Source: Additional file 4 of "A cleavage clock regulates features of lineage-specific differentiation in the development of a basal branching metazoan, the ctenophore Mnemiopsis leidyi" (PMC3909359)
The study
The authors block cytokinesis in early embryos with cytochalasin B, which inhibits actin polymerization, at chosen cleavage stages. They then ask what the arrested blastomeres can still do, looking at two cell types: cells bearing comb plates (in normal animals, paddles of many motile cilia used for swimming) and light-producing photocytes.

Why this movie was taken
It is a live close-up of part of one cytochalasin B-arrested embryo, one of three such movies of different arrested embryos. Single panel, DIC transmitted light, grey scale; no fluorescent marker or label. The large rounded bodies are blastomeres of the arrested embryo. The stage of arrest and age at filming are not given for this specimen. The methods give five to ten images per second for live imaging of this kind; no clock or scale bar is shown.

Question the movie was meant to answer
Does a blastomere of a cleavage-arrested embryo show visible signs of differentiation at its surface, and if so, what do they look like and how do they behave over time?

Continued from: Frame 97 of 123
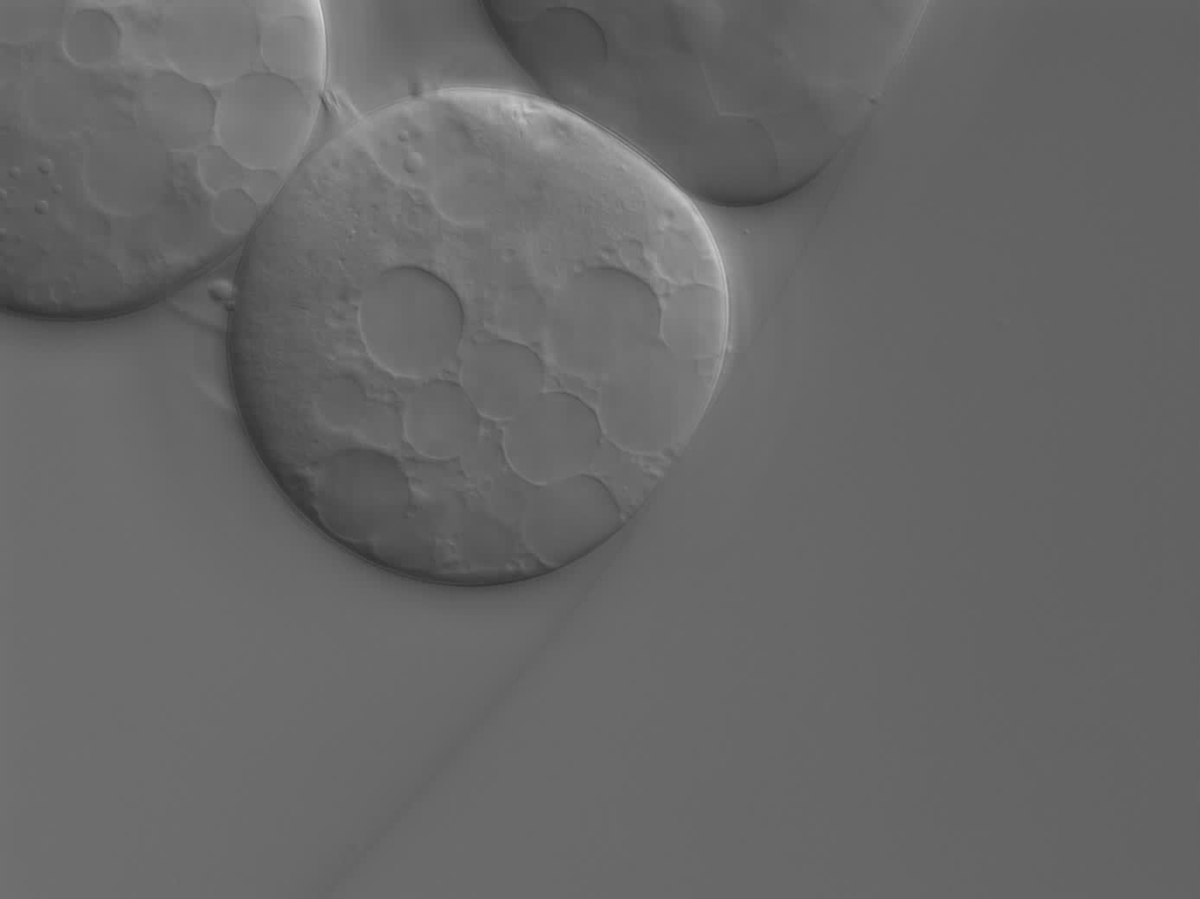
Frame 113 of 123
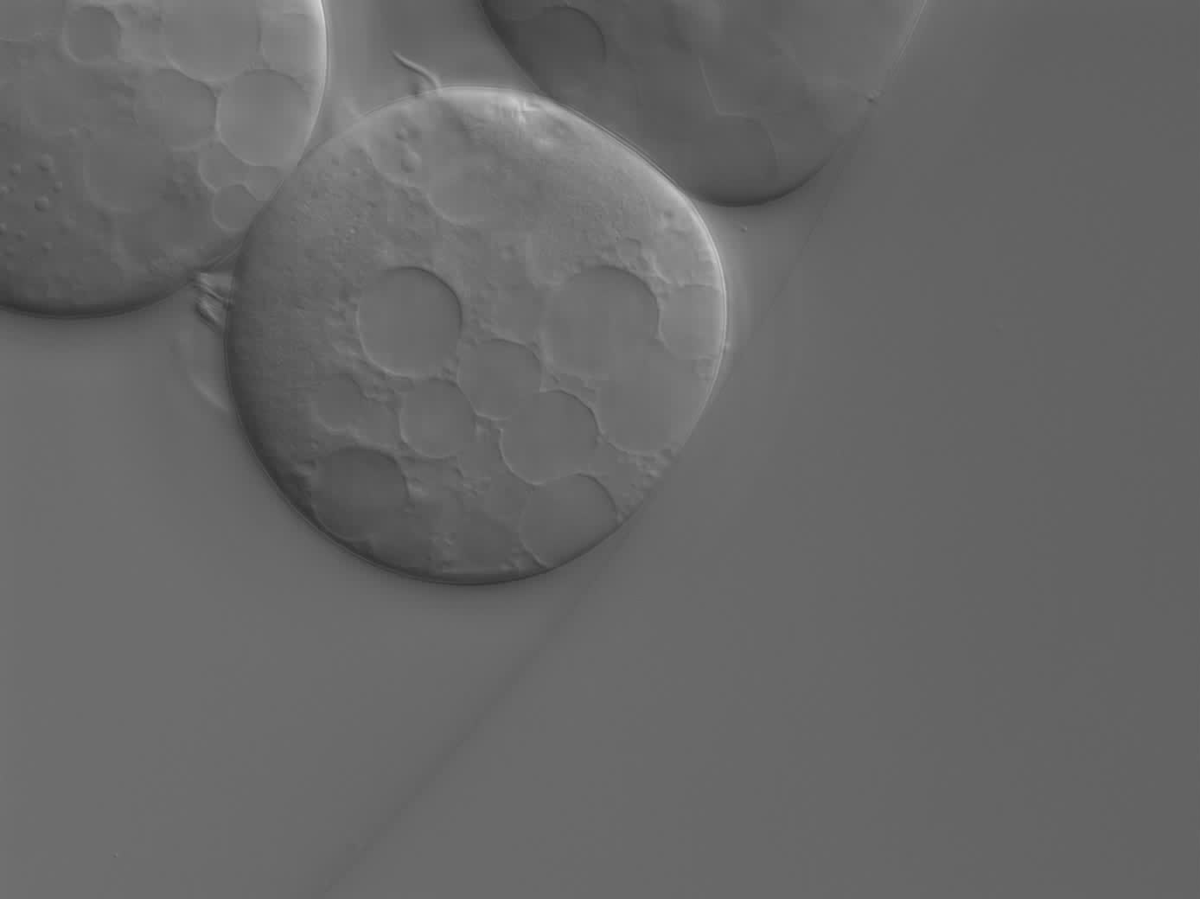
The arrested blastomere keeps its cilia beating, and its sites still show no common timing. Below the left contact, the bundle now alternates between the flank and the space beyond the focal plane nearly every frame or two: folded at 98–99, gone at 100–101, back at 102–103, gone at 104–105, folded at 106, gone at 107, folded at 108, gone at 109, folded at 110–111, gone at 112 and folded at 113. This quick alternation again shows how coarsely the beat is sampled.

The upper-edge process sometimes coincides with the folded bundle, as at 108 and, in a long S-shaped bend, at 113. It also stands out in the same bend with the bundle swept away at 101 and 109, and leans out of focus with the bundle folded at 98, 106 and 111. The matches are therefore no more than expected from two tufts beating separately, each bending its own axonemes. A small dark spot beside the process base stays put throughout and is not the process itself.

The farther flank tuft shows with the bundle gone (105, 112) and folded (111, 113), so it is not tied to the bundle either. The knob is exposed whenever the bundle clears, supporting a persistent protrusion near the ciliary bases.

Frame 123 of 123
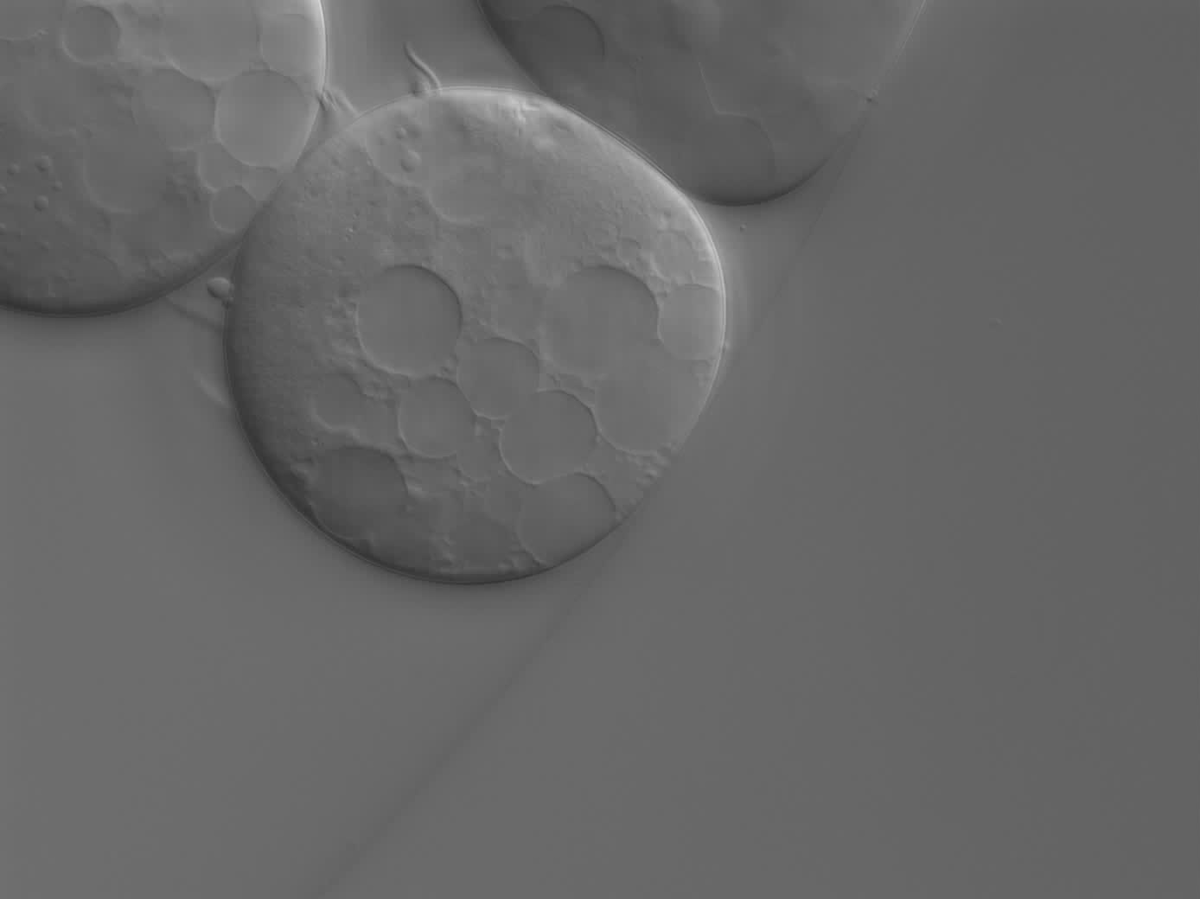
The arrested blastomere is still beating its cilia when the movie ends, with its tufts as independent as before. The left bundle opens at frame 114, reaches toward the neighbour at 115, is gone at 116, angles outward at 117, folds at 118–119, fades at 120, is gone at 121 and reaches out again at 122, fading to thin strands beside the exposed knob at 123. The upper-edge process stands out in its S-shaped bend with the bundle folded (118–119) and with it outstretched (115, 123), yet leans away with the bundle outstretched at 122 and gone at 116. One bundle posture thus pairs with opposite postures of the process, as expected if the tufts share no timing signal, though sparse sampling still limits any reading of phase or weak coupling.

Across the movie, a blastomere that forms no furrow carries several persistent, motile ciliary tufts, so ciliary differentiation did not require completed cytokinesis after the arrest. The tufts probably represent a partial comb-plate programme, with axonemes assembled and powered but no complete paddle evident. Ciliary type and lineage cannot be settled from DIC alone.

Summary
The arrested blastomere bears cilia that beat without cell division. Cytochalasin B blocks the actin needed for cleavage, but it does not directly target the microtubules of ciliary axonemes. The movie gives no clock; at the stated five to ten images per second, 123 frames would span about 12–25 s.

At frame 1, a curved process already stands on the left flank, and by frame 17 a bundle nearer the contact has folded, swung out of the focal plane and reached toward the neighbour repeatedly. It continues until frame 123, probably driven by dynein using ATP. The bundle is folded at frame 33, reaches the neighbour at 65 and is reduced to faint strands at 97 and 123. A second tuft with its own base lies farther along the flank, other cilia work in the upper cleft, and a long process on the upper edge swings between an S-shaped bend and a faint, tilted-away posture. The bundle, the farther tuft and the upper-edge process show no shared timing beyond chance. No furrow forms, and the yolk-like spheres keep their arrangement. The cilia were built before filming began, so the movie shows their operation, not their assembly.

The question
Yes for cilia: the surface shows clear signs of differentiation, as clustered, slender, motile cilia that return to similar postures while the cell body barely moves (frames 4–19, 59–65, 108–123). Several strands move together within the left bundle, and a row of aligned tips appears off the flank (frames 14, 30, 60). This is consistent with a partial comb-plate programme. In the paper's control embryo, cilia form broad curved paddles stacked in rows; here there are only loose tufts, as in the two other arrested embryos filmed. DIC cannot separate comb-plate cilia from other ciliary types or identify the lineage. Beat frequency and stroke direction cannot be read, because postures change within a frame or two. With no stage of arrest or earlier view, the movie cannot show when differentiation began. It shows no light production, so it says nothing about photocytes.

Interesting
1. The cilia seen in this focal plane lie on the left and upper margins, near finely granular cytoplasm, while the lower and right margins look bare. Another arrested embryo in the paper likewise shows a fringe on one side of one blastomere. Ciliary potential may be localized within the undivided cell. Confidence is moderate to low, because other planes are unseen. Test: stain tubulin and basal bodies through whole arrested embryos and compare them with cytoplasmic markers.

2. Tufts that appear to share one cell do not keep time: the upper process is bent with the bundle folded (113, 118), gone (101, 109) or outstretched (115, 123). A cell-wide voltage or calcium signal is probably not pacing each beat. In paired *Volvox* cells, fluid coupling weakens with distance (PMC4113993), so well-separated tufts may simply be too far apart. Confidence is moderate that no strong lock appears in these samples, low on the cause, since undersampling could hide one. Test: film at several hundred frames per second, then change medium viscosity and image calcium.

3. A rounded knob stays near the left bundle from frame 1 and is exposed whenever the cilia clear (frames 97, 123). Its outline sharpens during the movie without enlarging, probably through a small change of focus. It could be a bleb from a weakened cortex, or thickened ciliary bases. Its persistence is fairly certain; its identity is not. Test: label membrane, actin and basal bodies, use electron microscopy, and wash out the drug.

